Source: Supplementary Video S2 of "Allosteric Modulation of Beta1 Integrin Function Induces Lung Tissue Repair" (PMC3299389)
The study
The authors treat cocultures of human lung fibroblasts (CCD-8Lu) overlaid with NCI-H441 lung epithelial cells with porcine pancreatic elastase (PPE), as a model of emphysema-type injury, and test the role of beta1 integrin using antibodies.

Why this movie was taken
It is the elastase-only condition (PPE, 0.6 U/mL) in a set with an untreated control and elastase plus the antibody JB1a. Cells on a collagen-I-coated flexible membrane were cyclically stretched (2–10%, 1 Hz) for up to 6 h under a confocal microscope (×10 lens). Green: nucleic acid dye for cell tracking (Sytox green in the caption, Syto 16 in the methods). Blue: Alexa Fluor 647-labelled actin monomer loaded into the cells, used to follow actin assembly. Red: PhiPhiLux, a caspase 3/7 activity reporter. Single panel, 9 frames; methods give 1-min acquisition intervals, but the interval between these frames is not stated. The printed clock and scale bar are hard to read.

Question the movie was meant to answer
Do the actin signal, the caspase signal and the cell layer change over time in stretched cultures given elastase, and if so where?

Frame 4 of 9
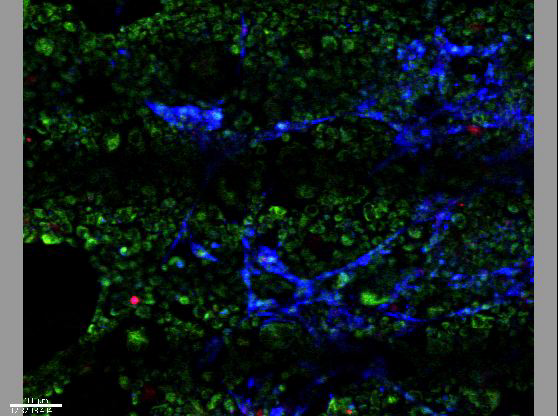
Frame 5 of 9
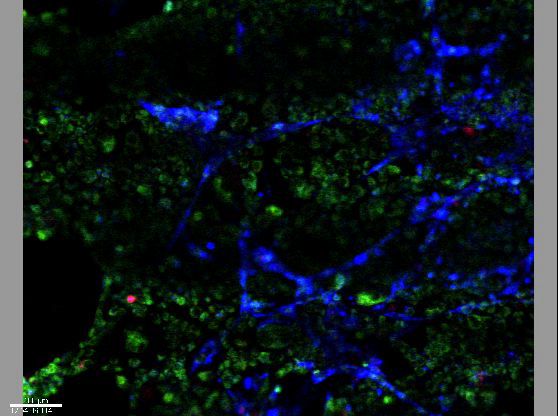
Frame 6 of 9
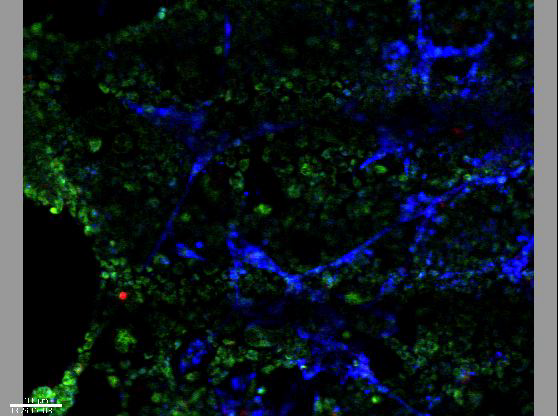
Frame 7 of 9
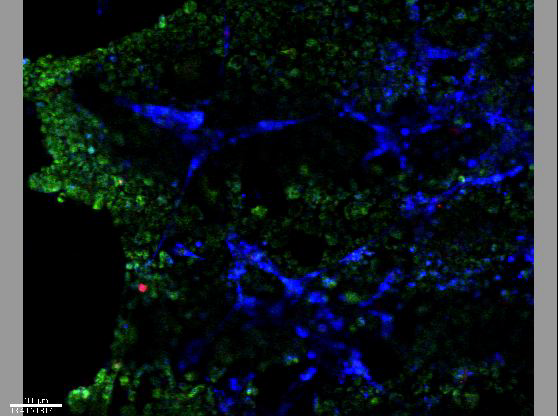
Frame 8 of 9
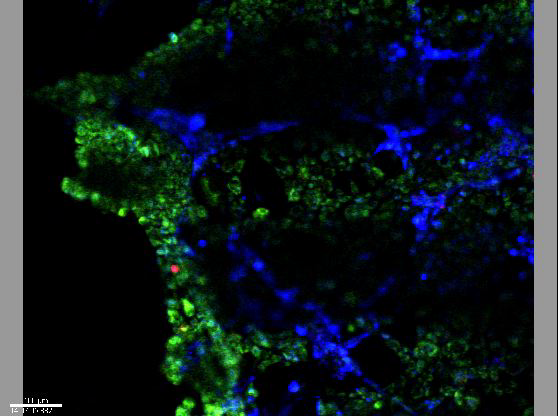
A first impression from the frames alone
The epithelium slides over fibroblasts that mostly stay in place. The rim and its caspase-positive spot travel several cell widths while the upper-left actin patch and star-shaped cell barely move. This places the failing attachment between epithelium and matrix or between epithelium and fibroblasts, rather than at the base of the whole coculture. Junctions within the sheet hold for longer. Which adhesion fails is inference, and cell identity is judged only from shape.

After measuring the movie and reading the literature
Cell-layer edge retracts while tissue farther in stays
In one elastase-treated, stretched lung-cell culture the layer beside a gap pulls back several cell widths while actin-bright cells stay put, but nearly all of the layer farther in stays put too, so only one site, not the movie as a whole, hints that epithelium slips past another cell type.

The tests that would settle the claim cannot be run: the movie has no cell-type label, no z-stack, no adhesion stain, and one field per condition. Which attachment fails is therefore untested.

The movement itself is real. Frame 9 copies frame 8. After removing field drift, the rim of the left gap advances about 70-80 px over frames 5-8, and the single caspase-positive spot moves about 54 px right and 29 px up over frames 6-8. The upper-left patch and star cell, two of two, stay within about 4 px.

The inference fails as a general statement because the compared objects lie at different distances from the gap. Within 50 px of the rim every trackable green patch moved (15 of 15, then 10 of 10), but no actin-bright object lies there to compare. Beyond 100 px green was still at 126 of 134 and 75 of 85 patches, and actin-bright objects at 21 of 23 and 19 of 23. Distance from the free edge thus predicts movement; cell type has hardly been tested.

One place speaks for the reader. At 50-100 px in the last interval, green moved at 12 of 12 patches while two of two trackable actin-bright objects, one site, stayed. The rim then lies over that site. In the interval before, the same zone was mixed: 5 of 11 green moved, 1 of 2 blue still. Slip, folding of a loosened flap, or overriding all fit.

Two of my own arguments are weaker than they looked. Weak blue moving with green in the rim may be spill-over, since the channels correlate there. The empty vacated membrane suggests that no fibroblasts were left behind, but a defocused interior band nearly passes the same test.

I favour local edge peeling (about 55%) over local slip past anchored cells (about 30%). Neither other movie shows a retracting rim, but neither has such a gap, and blue patches shift more in the control than here, so dependence on elastase is open.

The paper already names epithelial detachment and anoikis, citing these movies, and Figure 12 shows the compacted rim. Elastase-made gaps in lung epithelium are known (PMC5067913), as is contractile detachment of intact monolayers (PMC6398478). What is left is a small, measured case with one suggestive site.

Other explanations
1) Epithelium slips over anchored fibroblasts (reader's version), about 30% as a local event at the margin. For: 12 of 12 green patches moved and 2 of 2 actin-bright objects (one site) stayed at 50-100 px in 7->8. Against: in 6->7 it is 5 of 11 green moved and 1 of 2 blue still, with no object showing green moved and blue still together; interior epithelium is still; nothing is seen left behind on the vacated membrane. As a field-wide slide it is contradicted.
2) A loosened flap folds over still-attached tissue of both kinds, about 10%. For: bright piled rim. Cannot be tested in one plane.
3) Drift, stretch phase or focus as the whole cause, about 3%. For: 12-px jumps and focus bands, which explain much green loss. Against: rim motion is relative to a registered interior.
4) Actin-bright cells pull the margin inward, about 2%. The spindle arm meets the rim, but its lower part disappears there; untestable.

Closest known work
PMC3299389 (opened): same movie, states epithelial detachment/anoikis with elastase, no edge tracking. Nearest outside paper: PMC5067913 (opened passages): neutrophil elastase on lung epithelial monolayers, 6-h time-lapse, patchy gaps with unaffected areas; differs in that cells separate from each other with E-cadherin loss, no fibroblasts, no stretch. PMC3996324 (opened passages): cathepsin G weakens MCF-7 substrate hold with E-cadherin-dependent aggregation, and elastase degrades fibronectin; differs: tumour cells, no sheet edge or fibroblasts. PMC6398478 (opened passages): confluent MDCK monolayers contract and detach from a Matrigel-coated alginate wall, Matrigel staying on the wall; same: cohesive retraction by contraction; differs: no protease or fibroblasts, days not hours. PMC3777978 (search abstract only): bacterial protease, endothelial anoikis. Left as new: the measured margin-limited retraction in an epithelial-fibroblast coculture under elastase and stretch, with one possible slip site.

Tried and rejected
Withdrawn from my first report: 'weak blue in the rim moves with its green' (27 of 47 and 37 of 66 sites) as evidence that both layers move; green and weak blue pixels correlate 0.60 and 0.56 in the margin against 0.28 and 0.26 inside, so spill-over or actin within epithelium can explain it. The 87-89% green/blue agreement shares this weakness. Rejected: star cell and patch as the test of sliding, since they lie outside the fully moving zone. First distance count failed because the gap mask spread into dark interior (its distances not used). Raw 'green moved, blue still' counts (9 and 9) contain false matches. Empty vacated zone as proof: weakened by the focus control. A check was an unhelpful paper lookup. Cannot be run here: cell-type labels, z-stacks, adhesion staining, replicate fields, a control with a matched gap.

